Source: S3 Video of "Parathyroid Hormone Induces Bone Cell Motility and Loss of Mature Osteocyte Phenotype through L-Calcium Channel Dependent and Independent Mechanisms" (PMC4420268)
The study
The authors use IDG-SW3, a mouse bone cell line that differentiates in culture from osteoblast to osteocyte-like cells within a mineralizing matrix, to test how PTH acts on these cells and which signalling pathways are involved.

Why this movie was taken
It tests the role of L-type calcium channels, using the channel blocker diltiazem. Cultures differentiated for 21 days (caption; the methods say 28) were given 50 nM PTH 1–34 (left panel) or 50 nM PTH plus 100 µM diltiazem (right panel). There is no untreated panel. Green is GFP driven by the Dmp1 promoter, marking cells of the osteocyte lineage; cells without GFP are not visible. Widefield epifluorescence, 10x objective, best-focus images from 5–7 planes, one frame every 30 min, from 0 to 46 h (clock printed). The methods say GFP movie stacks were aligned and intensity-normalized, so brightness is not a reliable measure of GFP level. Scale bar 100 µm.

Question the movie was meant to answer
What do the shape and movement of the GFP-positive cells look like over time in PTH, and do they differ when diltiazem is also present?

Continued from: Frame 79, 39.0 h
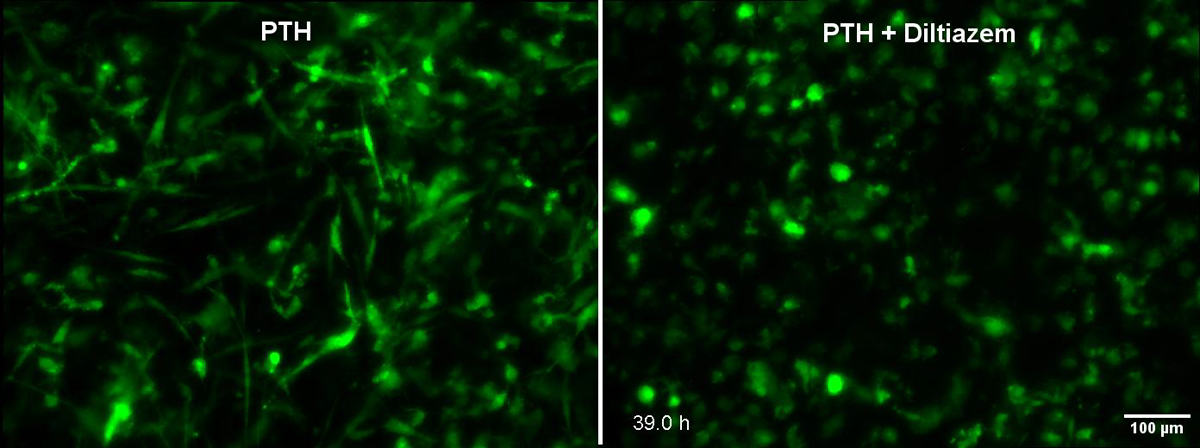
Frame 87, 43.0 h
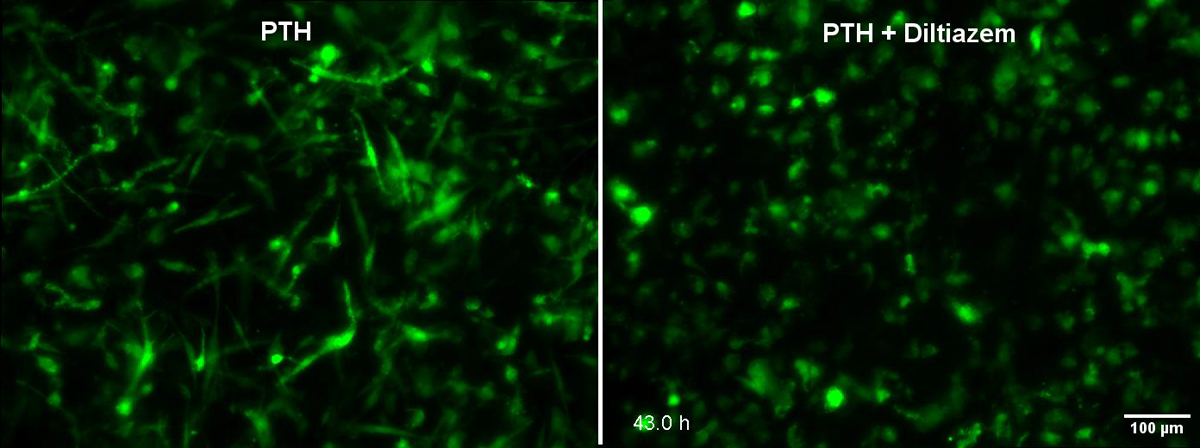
PTH-treated Dmp1-positive cells are still converting compact bodies into travelling spindles. A blurred compact cell below the broad overlapping group stretches by 39.5 h, draws out a thin leading process by 40.5 h and moves about 100 µm toward the group by 43 h, suggesting traction through attachments ahead. A second slender spindle slides some 50 µm alongside a bright spindle that stays nearly fixed until 43 h, perhaps along aligned matrix fibres. Elsewhere, a bright stubby mass draws out a long form with pointed arms by 42.5 h and by 43 h is two bodies about 80 µm apart, a small round one left behind and a larger branched one ahead. Overlapping cells parting is the likelier reading, because IDG-SW3 cells are reported not to proliferate under physiological conditions (PMC7488085), but division is not excluded.

With diltiazem, cell loss again looks partly like death. A bright round cell breaks by 41.5 h into a small body with scattered fragments, then fades, as in apoptosis. A narrowed cell vanishes by 39.5 h, so its late narrowing may have preceded loss. Drug toxicity could therefore explain some reduced spreading. Motility is now slight: a short spindle moves roughly 45 µm and a round cell about 20 µm, while most other cells stay put.

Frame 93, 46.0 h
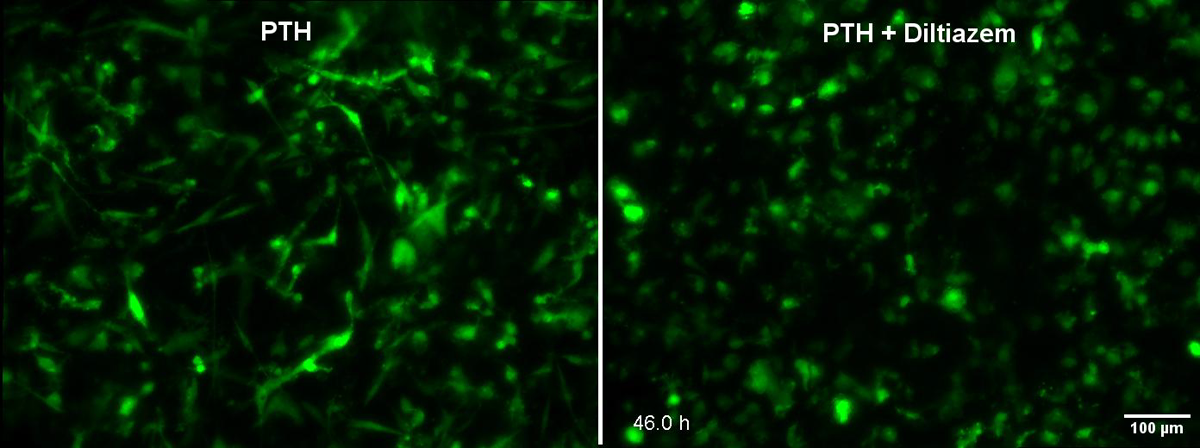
By the end, PTH-treated Dmp1-positive cells are still remaking their connections as they move. The small round cell that had collapsed at 37 h finally re-polarizes: it lands a thin process on the arm of a long neighbour by 43.5 h, then transfers its body some 50 µm along it by 46 h, as if hauled by a new adhesion. The branched cell that left its round partner travels a further 75 µm and gathers into a short spindle. A bright spindle instead draws its body about 45 µm away from the broad group by 44 h while keeping a long, thin process toward it. That group opens up late: a diffuse cell narrows at 45.5 h and becomes an oval body about 60 µm away by 46 h, leaving a broad triangular cell.

With diltiazem, the culture has grown quiet. Over the last 6 h about 7% of its field rearranges, less than half the share at 24–36 h, against about 40% in PTH and 3% in the study's untreated control movie (S1 Video) at the same time. Some spreading survives, since a compact cell broadens and turns spiky by 46 h and a round one draws out points from 45 h. The quiet may reflect sustained channel block, but the loss of several bright, motile cells also contributes, so toxicity and unequal starting fields still prevent a firm conclusion about L-type calcium entry.

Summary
Dmp1-positive cells, probably still embedding in mineralizing matrix, appear able to rebuild adhesions and actomyosin tension. PTH1R signalling through cAMP/PKA, perhaps with calcium entry, could drive this, but neither pathway is visible here. In PTH, plump, clustered cells at 0 h changed patchily by 3–6 h. By 12–18.5 h many were spindles or triangles with long processes. Cells then cycled through protrusion, rear release, compaction and re-spreading: one collapsed at 20.5 h, regained a broad shape by 22 h and migrated again from 26 h. Body movements reached about 150 µm (33.5–35 h). The share of the field rearranging per 6 h rose from about 6% to 35–40% and stayed there to 46 h.

With diltiazem, most small cells held position throughout. Some large cells elongated, pulled themselves along processes (16.5–18.5 h), reversed direction (32–33 h) or glided while round. Rearrangement peaked at about 16–17% per 6 h (24–36 h). Compact forms became prominent from about 25 h, several bright cells were lost from 33 h on, and by 40–46 h only about 7% of the field changed.

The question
The movie answers partly. In PTH, Dmp1-positive cells become elongated, extend long processes and move repeatedly: elongated outlines rise from about 10% to 20% by 24–30 h. With diltiazem they stay at 2–6%, similar to the untreated culture in the study's control movie (S1 Video), most small cells stay put, and movement is largely confined to large, often compact cells. Movement is reduced, not abolished: at 24–36 h it is about half the PTH level but above the untreated culture (1–6% per 6 h). Individual spindles and long arms still form, as at 18.5 and 25 h. Because untreated cells barely move, PTH is the likely cause of the movement from about 6 h on. The contrast is consistent with a contribution from L-type calcium entry, more clearly to elongation than to motility. It does not prove one, because the fields differed at 0 h, there is one field per condition, the untreated culture is in a separate recording, no culture received diltiazem alone, and toxicity is possible.

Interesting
1. A PTH-treated cell collapsed within 30 min, then re-spread within about 1.5 h (20–22 h), ending almost where it had stood at 16 h. Tension may outrun adhesion, so that a cell recoils along its own anchored tail. The event is clear; the mechanism is a guess. Image F-actin and paxillin, with and without blebbistatin. With diltiazem a rounded cell also put out processes within an hour (21.5–22.5 h) but was oval again by 25 h, so the duration of re-spreading is worth measuring.

2. With diltiazem, large bright cells moved while small ones stayed put (18.5–46 h). Small cells may be more mature, matrix-confined or more sensitive to the blocker. I am fairly sure of the pattern, but size may partly reflect focus. Use confocal imaging with a matrix label and sclerostin staining, and compare diltiazem alone.

3. With diltiazem, one round cell became two bodies at 32 h and nearly vanished by 33.5 h, another fragmented at 41.5 h, and others vanished. Blocked calcium entry or off-target toxicity might kill cells, mimic reduced spreading and explain the late quiet. I am moderately sure that two died, and unsure about the rest or the cause. Add a caspase-3/7 reporter, test lower doses and another blocker such as nifedipine, and knock down Cav1.2.

